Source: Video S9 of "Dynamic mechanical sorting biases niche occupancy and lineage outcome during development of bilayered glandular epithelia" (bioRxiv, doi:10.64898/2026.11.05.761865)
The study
The authors use mouse embryonic gland explants and organoids, with live imaging and genetic or drug perturbations, to ask how outer (basal) and inner (luminal) cell layers are organised and how cell position, mechanics and fate relate.

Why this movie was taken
It follows an early mammary organoid, grown in Matrigel from sorted adult mouse basal cells, from day 2 of culture; no perturbation is stated. NLS-mKate2 (magenta) marks nuclei. Hes1-emGFP (green) reports expression of the Notch target Hes1 and is used as a marker of luminal commitment; the GFP protein is stable, so rapid falls in expression may not show. Three panels show the same organoid: left, merge; middle, NLS-mKate2; right, Hes1-emGFP. Light-sheet imaging, one z-stack every 5 min; the printed clock runs from 00:00 to 11:55, read as h:min. Whether the view is a single section or a projection is not stated. Scale bar 25 µm. Any yellow arrows were added by the authors.

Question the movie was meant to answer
How do cell number, cell position and Hes1 reporter level in individual cells behave over time in an early organoid?

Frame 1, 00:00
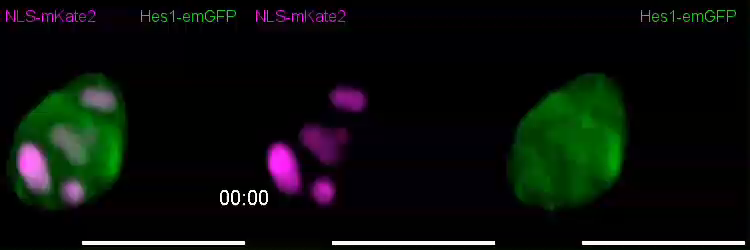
This organoid is a small cluster of mammary epithelial cells descended from sorted adult basal cells. In the gland, basal cells contact the basement membrane and surround the luminal cells. In other work, basal cells removed from luminal neighbours regain the ability to make luminal cells, and Notch signalling promotes that switch: a ligand on one cell activates Notch in a touching cell, whose released intracellular domain turns on targets such as Hes1. Matrigel supplies basement-membrane proteins such as laminin to the outer surface, so a cell enclosed by neighbours would lose matrix contact and gain cell contacts. The movie can test whether cells become internal as their number rises, and whether Hes1 rises before or after that move.

At day 2 the cluster is compact, only about 20 µm across, with no evident lumen. NLS-mKate2 shows three separate nuclei near the edge and a dimmer, irregular central signal that could be one nucleus or two overlapping ones, so roughly four or five cells are visible. The central signal hints at an internal cell, but it could lie above or below the others. Hes1-emGFP is low to moderate throughout, strongest along one flank, and no single cell clearly stands out as luminal-committed. Because the GFP is stable, this level partly reflects earlier expression.

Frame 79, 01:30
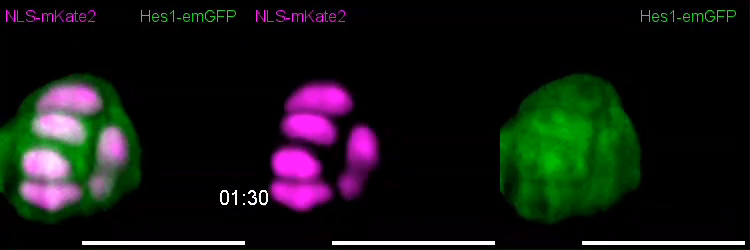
The organoid's cells reshuffle early and then settle, and one of them already carries more Hes1 reporter than its neighbours. Between 00:10 and 00:25 the dim central signal is replaced by two nuclei while the two brightest outer nuclei stay roughly in place; after 00:30 the pattern changes only slowly, and by 01:30 four nuclei stand in a stack beside two others. Whole-cluster rotation, known in other mammary clusters (PMC12714399), or cells exchanging neighbours could explain the early change; the frames cannot separate them.

At least six nuclei are now distinct, so my earlier four or five was probably an undercount. No nucleus visibly loses its NLS-mKate2 outline, as expected in mitosis, so nuclei entering view explain the rise more simply than division, though a missed division is possible. By 01:00–01:10 one nucleus is crescent-shaped along the surface, with a smaller one beneath it, hinting at an outer cell covering an inner one.

From 00:20–00:35 one nucleus near the upper surface stands out in Hes1-emGFP, at nearly twice the level of the others by 00:35, and it keeps that signal through 01:15. It has no visible cell outside it at first, so reporter can be raised before a cell looks internal, although cover above or below would be missed. The bright flank of 00:00 vanished within 10 minutes, too fast for stable GFP decay, so movement or the view probably changed it.

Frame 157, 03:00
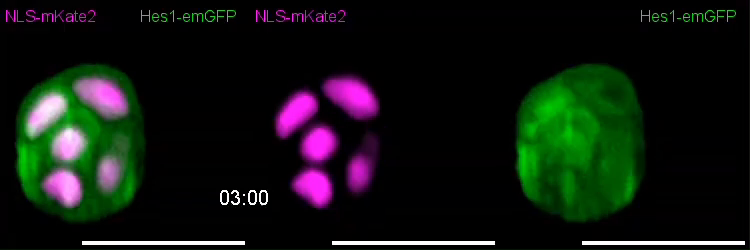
The organoid's cells keep their neighbours for the most part, and the Hes1 reporter difference widens from one cell to two. The authors' arrows at 01:55–02:30, which their legend says mark the onset of symmetry breaking, point to two neighbouring cells whose nuclei carry about 1.4 times the Hes1-emGFP of the others. They probably express more Hes1 or have inherited more GFP, perhaps through uneven Notch signalling. One of them is the cell that already stood out from 00:35, so the difference was building before the arrows appear.

The two reach different positions. That earlier cell's nucleus is round and central by 03:00, with four nuclei around it, yet its reporter is about as bright as when it lay near the surface, so moving inward added little. The other's nucleus lies lengthwise along the periphery and is at least as bright, so higher Hes1 does not yet go strictly with an inner position. Depth is the main limit, because either cell could have been covered above or below.

About five nuclei remain visible, with no mitotic figure. The opposite nucleus dims and partly returns, more likely by moving in depth than by cell loss; uncertain depth also limits calling the central cell enclosed.

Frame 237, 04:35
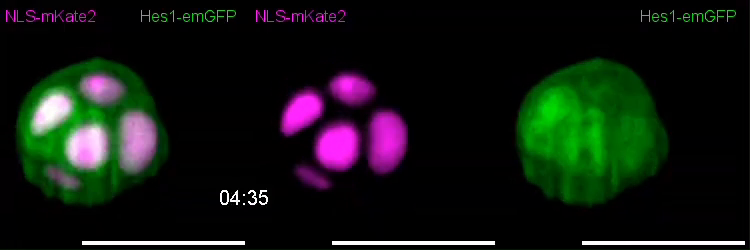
The organoid's cells are settling into a one-inside, several-outside arrangement, although Hes1 reporter level does not yet match it. At 04:20–04:35 a large, rounded nucleus sits centrally among four peripheral ones, mostly flattened along the surface, as expected if outer cells spread on matrix around an enclosed cell. The neighbour pattern is mostly retained, while the outer cell opposite the Hes1-high flank bulges outward at 03:15–04:00 and again at 04:35, probably pushing against or pulling on matrix.

The strongest Hes1-emGFP stays with the peripheral cell that was already brighter; the central cell is moderate and the end cells about half the peripheral cell's level. Raised Hes1 thus persists at the edge for over an hour, so central position is not strictly required, though this cell could be covered in depth. Vertical striping makes smaller differences unreliable.

A sixth nucleus appears between the central cell and its lower neighbours at 03:30–03:50, clearest at 03:50, then fades by 04:00. It lies in low Hes1-emGFP, unlike the central nucleus, which stays moderately bright throughout, so the central cell is probably still the same one. No mitosis is visible.

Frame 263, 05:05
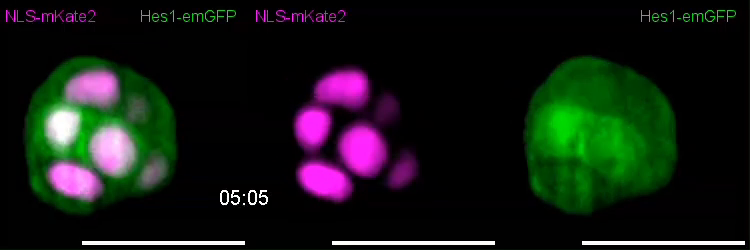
An outer cell opposite the Hes1-high flank enters mitosis, the clearest division so far. Its nucleus is large and intact at 04:35. By 04:40 NLS-mKate2 has become a faint haze across the bulging cell, as expected when the nuclear envelope breaks down and the protein mixes with cytoplasm. The haze lasts to 04:50. At 04:55 a small, dim nucleus lies low on that flank, and it brightens steadily to 05:05 while the bulge flattens, so it is probably a daughter re-importing the marker and has stayed outside. The second small nucleus higher on the flank is more likely a neighbour: it can be followed back to a tail beside the end cell that was already visible at 04:50, while the mother was still a haze. The sister is therefore not identified, and the division's orientation remains open.

The 04:35 bulge now looks more like mitotic rounding than the matrix interaction I suggested.

The dividing cell was not Hes1-high. Reporter is strongest in the flank cell, whose nucleus has rounded and perhaps shifted slightly inward, and extends more weakly to the central cell. Lower-Hes1 cells lie at both ends, so Hes1 level and position may be starting to align.

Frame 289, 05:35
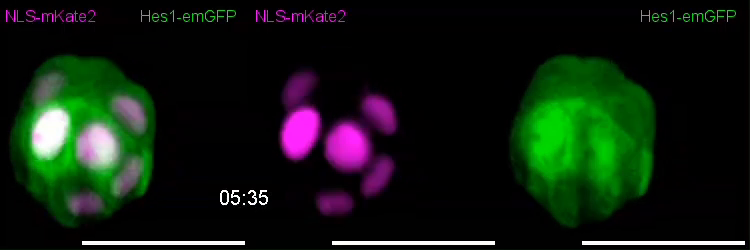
The two low-Hes1 end cells enter mitosis almost together, making three outer divisions in half an hour, while the two brightest-Hes1 cells, on the flank and at the centre, stay in interphase. Both end nuclei are intact at 05:05. By 05:10 their NLS-mKate2 fills rounded, bulging cell bodies as a faint haze, the sign of nuclear envelope breakdown; moving out of depth would not produce this. The haze lasts about 15–20 minutes. By 05:35 a small, dim nucleus lies at each end, probably daughters re-importing the marker. Their sisters may be hidden in depth, and the lower nucleus on the opposite flank, lost by 05:15, could be the earlier one returning or a new daughter. The upper nucleus I doubted at 05:05 becomes bright within 5 minutes, faster than the daughters here regain the marker, which fits a neighbour moving in depth.

Mitotic rounding probably presses on neighbours: the flank nucleus flattens against the upper dividing cell, then becomes oval again.

The visible new nuclei are all peripheral, so division is adding outer cells around the Hes1-higher pair, although the flank cell still lies near the edge. Since about 02:00 that flank cell's reporter has climbed by roughly a third, while the central cell's has stayed flat, so the rise is gradual and is not tied to a central position. A shadow at 05:30 makes small changes around that frame unreliable.

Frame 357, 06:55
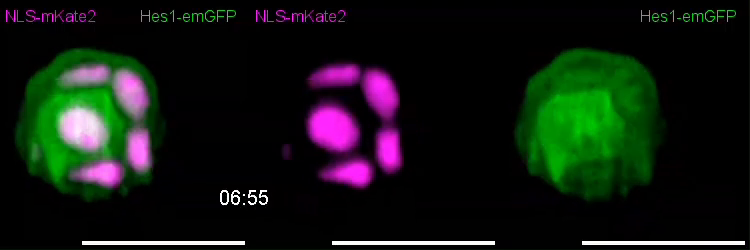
The divisions have built an outer layer around a central, Hes1-higher cell. A second nucleus appears near each former end cell, one at the top from 05:50 and one at the bottom by 06:00. All brighten as NLS-mKate2 probably re-accumulates, so these are plausibly the sisters I could not find at 05:35, although cell movement could also bring in neighbours. By 06:15 six peripheral nuclei surround the round central one, the highest clear count so far. Outer nuclei then flatten or slide along the surface, as expected of cells spread on matrix.

The Hes1-high flank cell's nucleus disappears between 06:15 and 06:25 while reporter there persists. Movement in depth is likeliest, because no clear haze or returning daughter nuclei mark mitosis; the speck at 06:55 is unidentified.

By 06:55 Hes1-emGFP is higher around the central nucleus than in outer cells above and beside it, strengthening the link with inner position. The higher signal still reaches the flank edge, however, and no sharp Hes1 rise accompanies enclosure.

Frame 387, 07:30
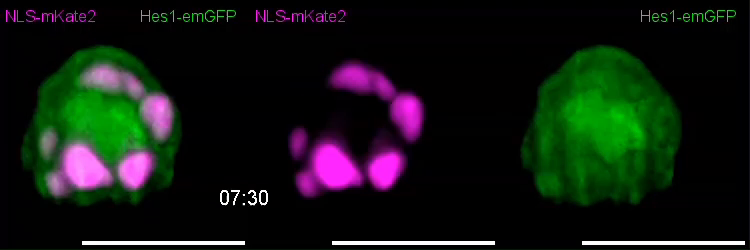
The central, Hes1-higher cell now enters mitosis, so this cell is still proliferating despite its inner position and raised reporter. Its nucleus is intact at 07:10. By 07:15 NLS-mKate2 is a faint haze filling a large, round cell body with moderately high Hes1-emGFP, as expected after nuclear envelope breakdown. The haze persists to 07:25 and is nearly gone by 07:30, but no central daughter nuclei are evident. They may still be re-importing the marker or lie out of depth. The small nucleus at the lower flank is already present at 07:25, before the haze clears, and sits outside the mitotic cell in low Hes1-emGFP, so it is more likely a neighbour than a daughter; division orientation is unresolved.

The speck at 06:55 was a flank nucleus coming into view. By 07:00 it lies in a dimmer rim outside the bright Hes1 region, so that region is covered on the flank more than I judged, strengthening the link with inner position.

At 07:20 the brightest reporter is still within the mitotic cell, with a thin bright wedge beside it. By 07:30 the brightest area lies on that wedge's side and contains no nucleus, perhaps a second inner cell whose nucleus is out of depth.

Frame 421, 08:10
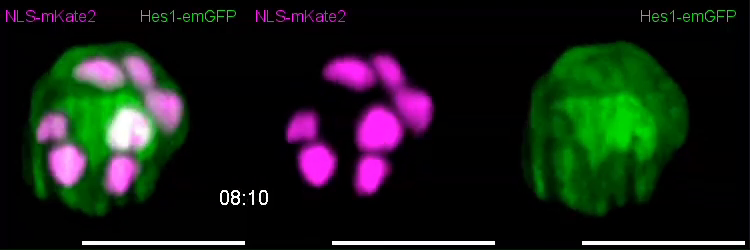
A large nucleus emerges in the brightest part of the Hes1-high core, more likely a second, undivided inner cell than a daughter of the 07:15 mitosis. It is faint by 07:35, about 20 minutes after envelope breakdown, and bright by 07:45–07:50. That timing would suit re-import of NLS-mKate2, but by 08:00 its profile is about 55 µm², as large as the mother's before division, whereas the outer cells' daughters were only about half their mothers' size at this stage. It also appears where bright, nucleus-free reporter already lay beside the mitotic cell. Its size and reporter level resemble the Hes1-high flank cell lost from view at 06:20, though the two cannot be joined. The outer nucleus beneath it dims and later recovers, so a shift in depth is under way.

The mitotic cell's daughters are therefore unplaced. The Hes1-bright core extends well beyond this nucleus, leaving room for them; a faint trace beside it at 08:00 is gone by 08:05.

By 08:10 six nuclei lie in the dimmer rim around this one, and the core has a sharper boundary, the clearest match yet between high Hes1 and inner position. The core nucleus carries about twice the reporter of the rim nuclei. The small lower-flank nucleus sits in that rim, so it remains best read as an outer neighbour.

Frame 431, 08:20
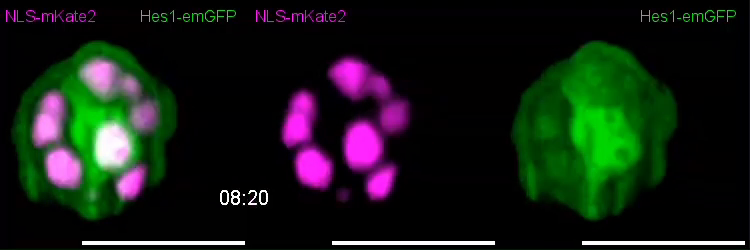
The organoid now has a sharply defined Hes1-high inner core inside a lower-Hes1 outer layer, while its cells keep shifting around one another. A seventh outer nucleus emerges beside the flank pair, dim at 08:15 and distinct by 08:20, giving eight clear nuclei, the highest count so far. No haze precedes it, so it probably entered view rather than arising by division. Two nuclei on the opposite flank dim over the same 10 minutes, so the cluster may be turning in depth.

The inner nucleus stays intact and moves slightly toward the lower pole as the outer nucleus there slides outward. It contains a small GFP-poor spot, probably a nucleolus, as expected of an interphase cell. Hes1-emGFP now forms an angular region with straight edges, probably contacts with outer cells, and the inner nucleus carries a little over twice the reporter of the outer ones. This region still extends well beyond the nucleus, leaving room for further inner cells, including daughters of the 07:15 mitosis. The sharper boundary need not mean new Hes1 expression, because turning could bring the core more fully into view.

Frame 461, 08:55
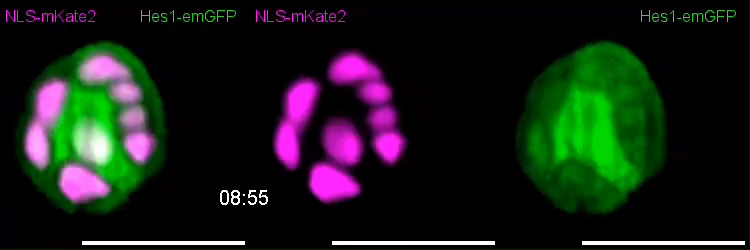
The outer cells keep shifting around an inner, Hes1-high core that keeps its place, so the two layers hold together despite motion. One outer nucleus slides to the lower pole, lengthening along the surface by 08:35–08:45. Its low-Hes1 cell body then forms a curved boundary beneath the core, the clearest sign yet of an outer cell covering inner ones.

On the opposite flank, outer nuclei dim almost to nothing by 08:45, then a row of three appears by 08:55. No haze marks mitosis, so they probably moved in depth as the cluster turned or cells slid. The count remains eight, seven outside and one inside, so there is no evidence of new cells.

The inner nucleus abruptly dims at 08:55, unevenly but with its outline intact, which fits tilting out of depth better than envelope breakdown; early mitosis cannot be excluded. The core broadens around 08:45–08:50, then shows bright bands separated by a dimmer strip. These could be two inner cells, but striping makes that doubtful, and no second inner nucleus is visible.

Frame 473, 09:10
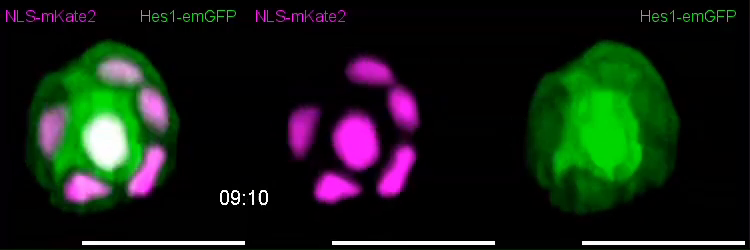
The inner, Hes1-high cell remains in interphase while outer cells shift around it. Its nucleus is fully bright again by 09:00 and stays smooth and intact, so the dimming at 08:55 was probably a shift in depth, and I can now set aside early mitosis.

On one flank, an outer nucleus fades to a trace by 09:05 and is gone by 09:10, while the one below it lengthens along the surface and slides toward the lower pole. On the other flank, two nuclei dim and only one remains. No haze accompanies these losses, so the fall from eight visible nuclei to six probably reflects cluster turning or cell sliding, not cell loss.

By 09:10 the brightest Hes1-emGFP forms a rounded area around the inner nucleus, probably that cell's body. Moderately bright, nucleus-free arms reach toward the flank, so a second Hes1-raised cell is plausible, though its nucleus and enclosure remain unconfirmed. The inner cell's clearer outline need not mean new expression.

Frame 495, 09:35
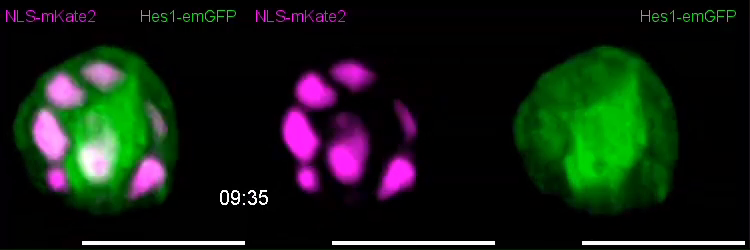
The outer cells keep circulating around the Hes1-high core, and a second inner nucleus may now be appearing. At 09:25 the inner nucleus is a single smooth oval. By 09:30 one side dims and its outline becomes angular, and by 09:35 it has resolved into a compact bright body capped by a fainter, curved one. This could be another inner cell, perhaps a daughter of the 07:15 mitosis, overlapping the known nucleus, or one nucleus tilting out of depth, as at 08:55. The bright part stays well defined and no cell-wide haze appears, so envelope breakdown is unlikely.

On one flank, two outer nuclei emerge gradually from 09:15, while the lower-pole nucleus fades by 09:35 and one on the opposite flank thins. This pattern fits whole-cluster turning, perhaps with sliding, rather than division or loss.

Hes1-emGFP loses its sharp peak over the inner nucleus and spreads through a broad, angular core reaching toward the upper flank. That is too quick for stable GFP decay, so it probably reflects the changed view. The outer cells remain lower in Hes1.

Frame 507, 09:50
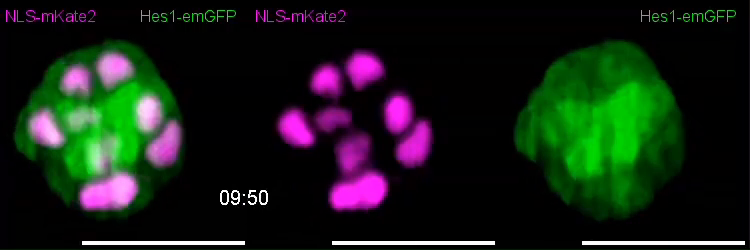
The organoid probably has two inner cells by now, sharing the Hes1-high core. The bright nucleus and its curved cap draw apart: the cap bends toward the upper flank by 09:45, and by 09:50 a dark gap separates two nuclei inside the outer ring. Both are already condensed out of any haze, so they look like two interphase nuclei unstacking, making the single tilting nucleus I considered at 09:35 less likely. The second could be a daughter of the 07:15 mitosis, but its path was not continuous, and both are dim, so an outer cell seen in depth remains possible.

Outer nuclei fade on one flank at 09:40 and two are bright there by 09:50, while a nucleus entering at the lower pole becomes two-lobed, probably two cells overlapping. This again fits turning or sliding, not division, and gives about nine nuclei, seven outside.

Hes1-emGFP splits into two brighter areas, one beside each flank, but striping and a nucleus-free bright area prevent assigning levels to each inner cell.

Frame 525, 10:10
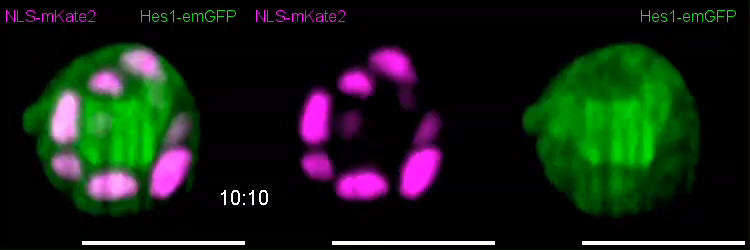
The inner cells stay enclosed by a layer of outer cells that keeps moving around them, but the organoid no longer shows two inner nuclei together. The lower inner nucleus shrinks to a faint wedge by 09:55 and is gone by 10:05. No cell-wide haze marks envelope breakdown, so it probably moved out of depth. The other persists beneath a flank cell, rounder and brighter at 10:05 but faint by 10:10, so two inner cells remain probable but unproven.

Outer nuclei emerge and brighten near the lower pole on both flanks, while the pair on one flank fades by 10:10. This gradual exchange again fits turning or sliding, giving up to eight outer nuclei at 10:05 without evident division. The lower-pole nucleus becomes a single oval, so my overlapping pair at 09:50 is now uncertain.

The two Hes1-bright areas merge into one block with a straight edge against the lower-Hes1 polar cell. My earlier split may therefore have reflected viewing angle and striping rather than separate cells. Much of this high-Hes1 core lacks a visible nucleus, leaving room for inner cells in depth.

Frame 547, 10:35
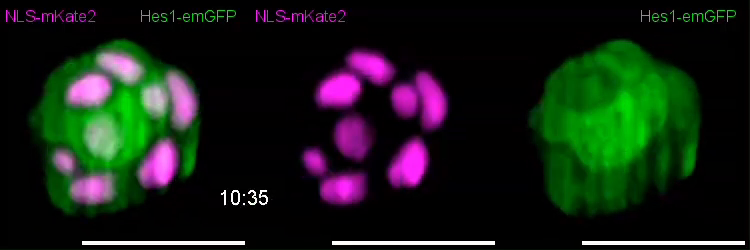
The Hes1-high inner cell stays enclosed and in interphase while the outer layer keeps moving around it. Its nucleus, a faint trace at 10:15, brightens and enlarges steadily to become a smooth, central oval by 10:35. This supports gradual return from depth, without the haze of mitosis. Hes1-emGFP again outlines a rounded cell body around it, bordered above by a low-Hes1 outer cell.

A second round nucleus emerges on the opposite upper flank from 10:20 and by 10:35 lies beneath a flattened surface nucleus. It overlaps raised Hes1-emGFP, so it could belong to another inner cell, although its depth and that cell's boundary are unclear. It is now a better candidate for a second inner cell than the faint trace that flickers across the core at 10:15–10:25.

The large flank nucleus beside the inner cell fades to a crescent at 10:30 and is gone by 10:35, while the lower-pole nucleus dims then returns. Without haze, turning or sliding remains likelier than division or loss; about eight nuclei are visible.

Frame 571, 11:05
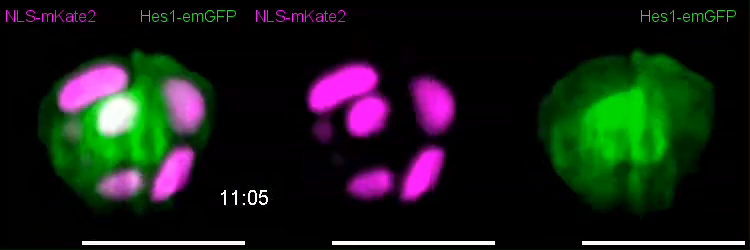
The Hes1-high core stays enclosed while the outer layer keeps moving, but the inner nucleus at its centre may have changed identity. The familiar nucleus narrows to a dim sliver by 10:50. At 10:55 a small, bright nucleus lies almost at the same place, and by 11:05 it is large and smooth against the upper outer nucleus. One nucleus may have tilted out of depth and back, or a second inner cell may have replaced it. The core stays high throughout, so I cannot tell these apart, but no haze suggests mitosis.

The second candidate on the upper flank brightens by 10:45, then is gone by 11:00. It lay at the core's edge in intermediate Hes1-emGFP, so its inner status remains uncertain.

At the upper pole, one outer nucleus overlaps a neighbour at 10:50, which probably becomes the shrinking flank nucleus beside it; the long nucleus left there is unlikely to be a fusion. About six nuclei remain visible, again consistent with turning or sliding. The straight boundary between core and low-Hes1 upper cell supports persistent layering.

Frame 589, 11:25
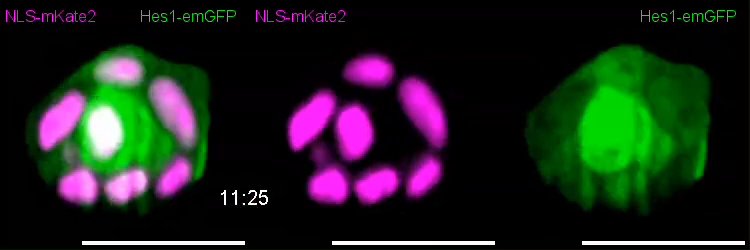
The inner, Hes1-high cell is now clearly in interphase, enclosed by a nearly complete ring of lower-Hes1 outer cells. Its nucleus stays smooth, lengthens and moves slightly deeper, away from the outer nucleus it abutted at 11:05. By 11:25, Hes1-emGFP outlines an oval cell body around it, and its nucleus carries about 2.7 times the reporter of the outer ones. An intermediate, nucleus-free zone toward the opposite flank could be part of a second inner cell or an outer cell seen obliquely. The sharper outline may come from a changed view rather than new expression.

A nucleus emerges at the upper pole from 11:10, and another at the lower flank brightens by 11:25, giving six distinct outer nuclei plus a faint trace. Neither follows visible mitotic haze, so movement from depth is likelier than division. The long upper nucleus slides about 10 µm along the surface down one flank, while the outer nuclei on the opposite flank and at the lower pole keep nearly the same place relative to the organoid. Rotation within the image plane alone would move them all, so this cell probably slides past its neighbours, or part of the movement is turning in depth.

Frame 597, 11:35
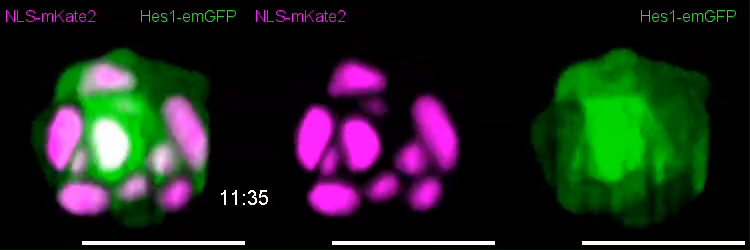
The Hes1-high inner cell stays in interphase while nuclei emerge around it from depth, so the organoid probably contains more cells than any one view has shown. The faint trace beside the flank cell becomes a small nucleus by 11:30. Another appears beneath the long nucleus on the opposite flank and is rounded and distinct by 11:35, giving nine clear nuclei, plus a new trace under the upper-pole cell. Two lower nuclei shrink meanwhile. No haze precedes these changes, so turning or sliding remains likelier than division, although the small, dim nuclei could be daughters of a mitosis out of depth.

The rounded nucleus sits in the intermediate-Hes1 zone inside the outer ring, making it a plausible second inner cell. The upper trace overlaps the Hes1-high core and is another candidate, but too faint to place.

Hes1-emGFP in the core changes from an oval to an angular block with a straight upper edge, probably where it meets the lower-Hes1 polar cell. The changed view can explain this without new expression.

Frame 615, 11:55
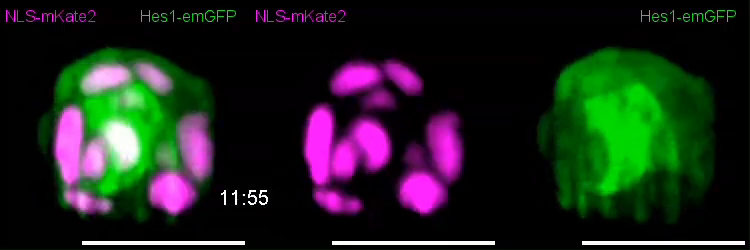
The organoid ends this movie as a Hes1-high core within a mostly lower-Hes1 outer layer, but a lower-Hes1 cell now extends inward beside the core. Its nucleus, small beside the flank nucleus at 11:35, grows steadily and by 11:50 abuts the central nucleus, which becomes indented, perhaps by contact. Hes1-emGFP is lower there and the core edge curves inward, so this may be an outer cell reaching inward or an inner cell with less Hes1; inner position and high Hes1 need not match exactly.

My second-inner candidate on the opposite flank fades by 11:55 and remains unconfirmed, whereas the trace beneath the upper pole strengthens within raised Hes1 and is now the better candidate. One lower nucleus becomes large and rounded, from overlap, tilting or possibly early mitosis, but no haze appears.

About ten nuclei are visible, against six at 01:30. Observed divisions explain part of this; depth prevents an exact count. No abrupt Hes1 rise clearly followed internalisation.

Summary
This organoid, grown from sorted basal cells, changes from a small, fairly uniform cluster into a Hes1-high core within a mostly lower-Hes1 outer layer. At 00:00 about four or five nuclei are visible and the Hes1 reporter differs little between cells. Cells reshuffle until about 00:25, then mostly keep their neighbours for several hours. By 00:35 one nucleus near the surface carries nearly twice the reporter of the others. At 01:55–02:30 the authors' arrows, marking what they call the onset of symmetry breaking, point to this cell and a neighbour. The first cell is central by 03:00; the neighbour stays at the flank.

Outer cells enter mitosis at 04:40 and, as a near-synchronous pair, at 05:10; the visible new nuclei are peripheral. The central, Hes1-raised cell enters mitosis at 07:15, but its daughters are not identified. From 08:10–08:20 the core is sharply bounded, and it persists to 11:55 while outer cells turn or slide around it. The organoid's visible area roughly doubles over the movie. Matrix contact outside and Notch signalling between touching cells could explain this pattern, but neither was measured here. No lumen is evident.

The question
The movie answers the question partly. Visible nuclei go from four or five (00:00) to six (01:30), five (03:00), seven (06:15), eight (08:20) and about ten (11:55). Mitoses explain some of the rise, but nuclei moving in depth prevent a true count. High Hes1 and inner position become associated between 06:55 and 08:20 and remain so, as 08:55 and 11:55 show. The brightest nucleus exceeds the rest by about 1.4-fold at 00:15, 2.2-fold at 05:05 and 2.7-fold at 11:25.

In this view, raised Hes1 comes before a central position. The cell that becomes central was already bright near the surface at 00:35, and its reporter stayed nearly flat until shortly before its mitosis. The flank cell's reporter climbed by about a third between 02:00 and 05:35 while it lay nearest the edge. Either cell could have been covered in depth, so the order is suggested and not settled. Stable, inheritable GFP and interrupted tracks prevent firm histories after 07:15, and one organoid cannot establish causality.

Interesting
1. The Hes1-raised inner cell divides (07:15). Cells acquiring luminal features may keep proliferating and expand the inner population themselves; in other work, basal cells with forced Notch activation need to proliferate to switch fate (PMC12084385). I am confident of the mitosis but not of where its daughters go. Full-volume tracking with a membrane marker and a short-lived Hes1 reporter could test this.

2. Layers persist while outer cells move (08:20–11:55), with straight core boundaries at 10:10. Inner and outer cells may differ in adhesion or cortical tension, so they slide without mixing. I am confident of persistence, but not of mechanism or of whole-cluster rotation versus sliding. Registered three-dimensional tracks, boundary laser cuts, and blocking integrin or myosin could separate these.

3. A lower-Hes1 cell reaches beside the core at 11:50–11:55. It could be an outer cell intruding or internalising before it raises Hes1, or a Hes1-low inner cell sending Notch signals. I have low confidence in these alternatives because its full shape is unseen. Longer imaging with membrane and Notch-ligand reporters, with and without Notch inhibition, could distinguish them.

